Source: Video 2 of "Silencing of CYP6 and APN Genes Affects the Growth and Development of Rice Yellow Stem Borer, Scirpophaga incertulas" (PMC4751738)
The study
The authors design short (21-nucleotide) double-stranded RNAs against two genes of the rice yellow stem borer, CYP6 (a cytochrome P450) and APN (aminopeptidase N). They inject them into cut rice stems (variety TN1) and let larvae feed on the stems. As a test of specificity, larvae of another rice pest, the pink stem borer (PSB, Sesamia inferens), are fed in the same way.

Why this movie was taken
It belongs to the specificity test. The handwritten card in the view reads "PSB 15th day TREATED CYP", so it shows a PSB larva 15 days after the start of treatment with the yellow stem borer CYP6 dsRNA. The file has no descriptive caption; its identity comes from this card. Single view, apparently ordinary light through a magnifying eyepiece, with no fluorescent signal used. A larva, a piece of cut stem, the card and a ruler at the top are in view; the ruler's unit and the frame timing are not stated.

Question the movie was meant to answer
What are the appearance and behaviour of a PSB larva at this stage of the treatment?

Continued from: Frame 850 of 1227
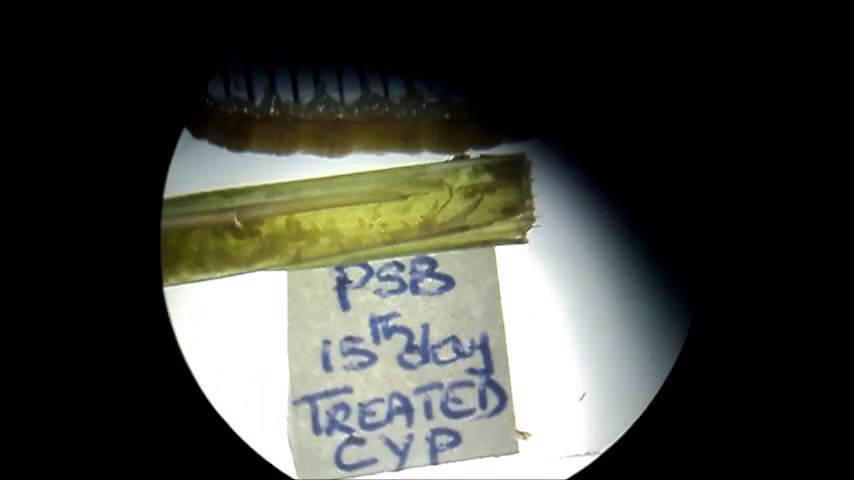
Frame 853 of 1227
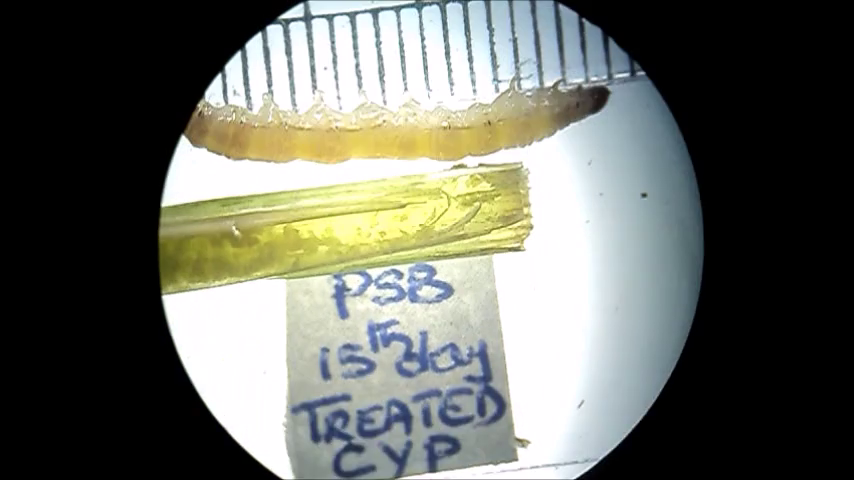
The larva has extended its front end while it was in the dark. The returning light shows the head about one and a half ruler divisions ahead of where it was last clearly seen, before the blackout. The blunt, tucked front has become longer and thinner, and the distance from the foremost abdominal proleg to the head has grown by about a fifth. The dark head points along the ruler's edge and the thorax curves gently toward it, with at least two hooked thoracic legs over the edge, probably touching or resting there. The four abdominal proleg pairs have not moved and the stem gap persists, so this is a reach rather than a step. Blood squeezed forward into a relaxing thorax, against a proleg grip, would produce it; when it began was hidden.

The clear view strengthens the spiracle reading. One dark spot lies just behind the head, then a gap of about two segments, then spots on the first two abdominal segments. Caterpillars normally have a spiracle on the first thoracic segment and none on the next two. The body is full, with a pale, translucent belly and brown back, and no widespread blackening or collapse. The dark head is its usual hardened capsule. None of this reports feeding or CYP6 silencing.

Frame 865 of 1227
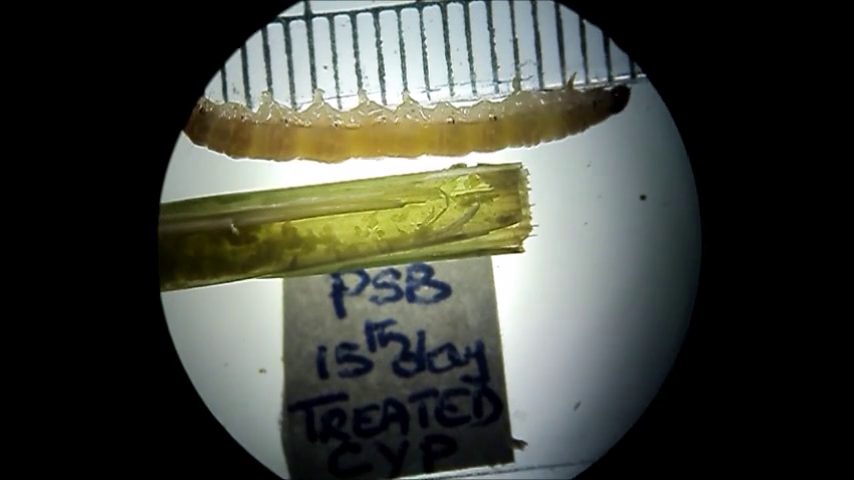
The larva carries its reach further along the ruler, lengthening its front while the abdomen stays anchored. The head advances by most of one ruler division, steadily at first and more slowly near the end, while stem and ruler hold their places. The four abdominal proleg pairs do not step. Ahead of them the shift grows: slight at the dark spots on the first two abdominal segments, clear at the forward thoracic leg and greatest at the head. The distance from the foremost proleg to the head increases by about another 10%.

Such graded stretching fits abdominal contraction squeezing blood into a relaxing thorax, against a proleg grip. The rearmost visible thoracic leg keeps its tip almost still as nearby body moves forward, so it may be braced on the ruler.

This active movement weakens both the rigid-freeze and weakness readings of the earlier pause. It is probing rather than crawling, with no feeding visible, and says nothing about CYP6 silencing.

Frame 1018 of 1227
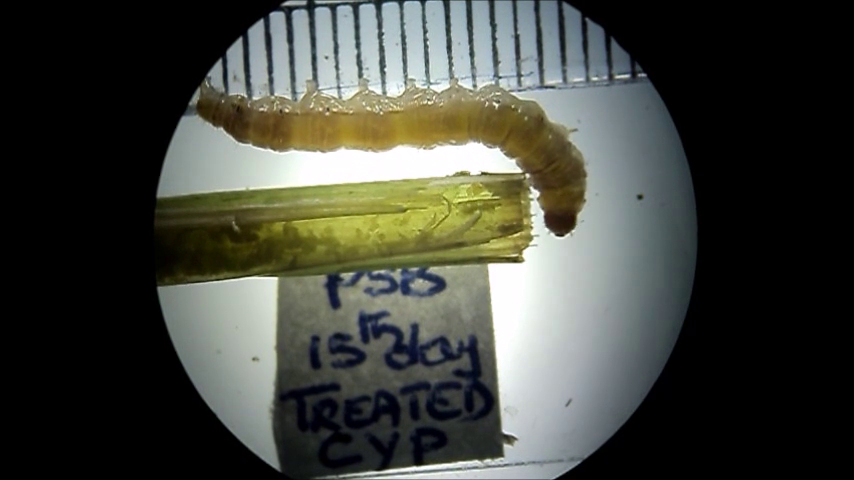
The larva crawls another step, then swings its front past the rice stem. The head reaches its farthest point by about frame 880, and the abdomen follows in order from the rear. The tapered tail comes into view around 877; the four proleg pairs then move ahead in turn from about 880 to 898, and the thoracic legs by 910. Each pair lands about two ruler divisions forward. This directly shows the back-to-front wave of caterpillar crawling, in which hooks release, the segment shortens and moves, then grips again. The head meanwhile draws back through frame 967, compressing the front.

Between frames 976 and 993 the thorax bends sharply backward, carrying the head past the cut end; by frame 1018 the bend opens into a longer reach. Dorsal muscle contraction, then blood-driven extension, would produce this while the prolegs hold.

The stem's cut end pivots away by about half a ruler division around frames 1000 to 1009, as the thorax meets its corner, strong evidence that the larva pushes it. Coordinated stepping argues against severe motor impairment, but no feeding is visible and CYP6 silencing remains untested.

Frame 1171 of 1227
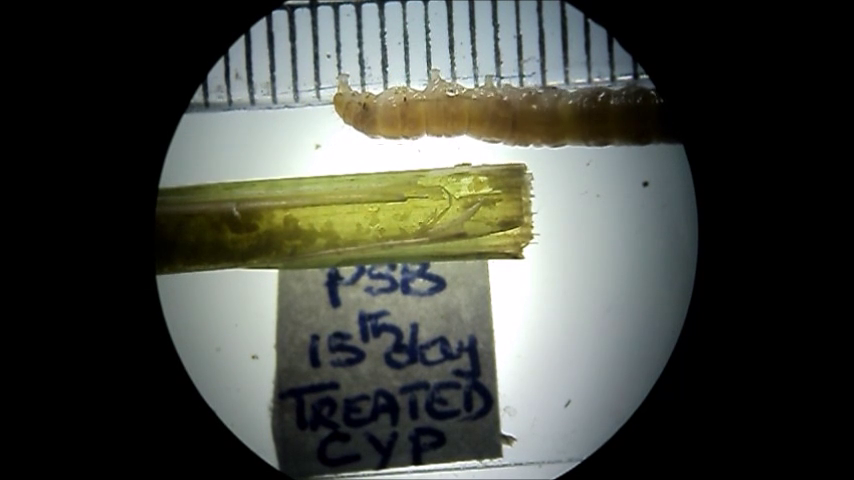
The larva abandons its probe beside the stem and crawls steadily along the ruler. It first opens the bend into a long reach by frame 1043, then swings its front back toward the ruler by frame 1069, and the head passes out of view. The stem's cut end moves a little way back toward the ruler as the thorax lifts away, further support for the larva having pushed it.

The rear then advances in three bursts separated by holds, about six ruler divisions in all, at roughly two divisions per step. By frame 1120 it has closed up behind the rearmost mid-abdominal prolegs; by frame 1145 it stays still while those prolegs move ahead. The terminal prolegs, now in view, thus lead the back-to-front wave: they release and regrip, then shortening passes forward segment by segment, with local hook release.

Repeated, well-timed steps show working neuromuscular coordination at day 15. Leaving the stem could be exploration or escape, and this alone does not show food refusal or CYP6 silencing.

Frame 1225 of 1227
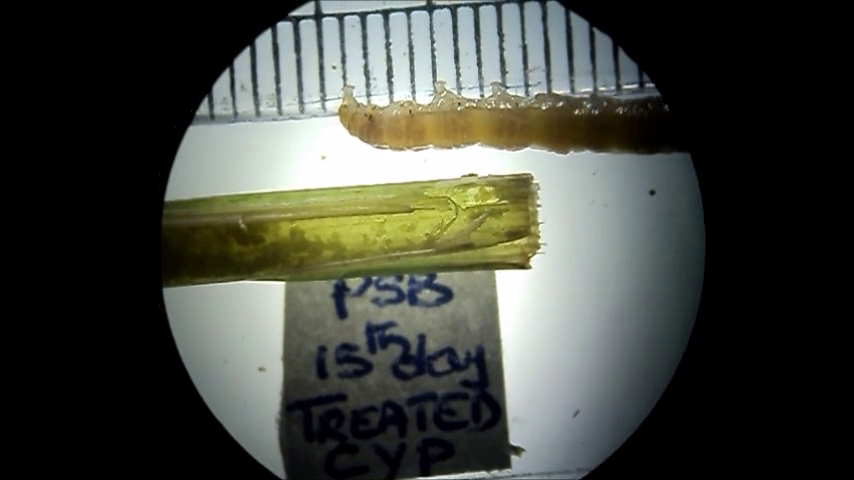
The larva stops stepping and holds its rear grip while the body ahead bends away and returns. The terminal proleg and the rearmost mid-abdominal proleg stay at the same ruler marks throughout. Farther forward, the trunk swings gradually off the ruler, back first toward the stem's side, until about frame 1207, then settles back along the ruler by frame 1225. Dorsal muscles shortening and then relaxing, or ventral muscles pulling back, would produce this around the anchored rear. The head is out of view, so the bend probably belongs to another search or steering movement ahead, but that cannot be confirmed. The next proleg forward stands out more clearly from the belly at the end, without a clear step.

The movie therefore ends with a full-bodied day-15 larva able to grip, reach, roll and crawl. That is compatible with this borer being spared, but without controls, visible feeding or transcript measurements it cannot establish specificity.

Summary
The pink stem borer larva is a muscular hydrostat: segmental muscles act on pressurised blood while hooked prolegs anchor the body. Times are frame numbers because the frame interval is unknown. At first it gripped the cut rice stem and arched its thorax (by about 52), then reached and twisted its head past the cut end (226–571). From about 571 it rolled about its long axis, head end first: the thorax turned toward the ruler (574–598), the front prolegs let go in order, and the tail left the stem last (by 634). It took one crawling step along the ruler (640–664), then lay nearly still until light was lost (838–847). The abdomen reappeared in the same place at 850, but the head had already reached ahead by 853. It reached further (865), took a second step (874–910), probed past the stem's cut end and pushed it aside (976–1018), then crawled about six ruler divisions in three back-to-front steps (1066–1171). It ended with its rear anchored while the trunk ahead bent away and returned (1171–1225). Steps came in bursts separated by holds, so grip, blood pressure and muscle timing were coordinated.

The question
The larva on day 15 is alive, plump and mobile, with a brown back, pale belly and no widespread blackening or collapse (frames 1, 745, 853, 1225). It is about 20 ruler divisions long when extended (910); the divisions are probably millimetres. It reaches (226–571, 853–880), rolls (571–634), pauses (700–829), and crawls with repeated proleg steps (640–664, 874–910, 1066–1171). No feeding is visible.

The movie answers the narrow question clearly for this larva's outward appearance and locomotion, but only partly for its behaviour, because feeding is untested and light was lost at times. In the paper's companion movie labelled as the day-15 untreated control, a larva in a split stem is also full-bodied, about 17 to 19 divisions long, and repeatedly reaches with its head. The two look broadly alike, but lighting and setting differ and each movie shows one animal. Whether the treatment spares this species stays open: no yellow stem borer is shown here, dsRNA intake is not recorded and CYP6 transcript is not measured.

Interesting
First, the roll released the prolegs from head to tail (571–634), but each crawling step ran from tail to head (640–664, 874–910, 1066–1171). The nerve cord may be able to drive proleg release in either order, or the twist may simply peel the front prolegs off. I am fairly sure of the difference, less of its cause. High-speed side views with recordings from proleg retractor motor neurons would test it.

Second, the larva lay nearly still while the light was uneven (700–829) and had begun a new reach by the time its front was lit again (853). The change of light could have ended the pause, but the still phase followed a roll and a step, included well-lit stretches (745), and could have ended on its own, so confidence is low. Randomised light and dark pulses without handling would test this.

Third, the larva left the stem and, after probing beside it, crawled away (571–634, 976–1171). This could be exploration, escape or rejection of the food. Confidence in any one is low. Choice tests between fresh, dsRNA-injected and buffer-injected stems, measuring frass and weight gain, would separate them.

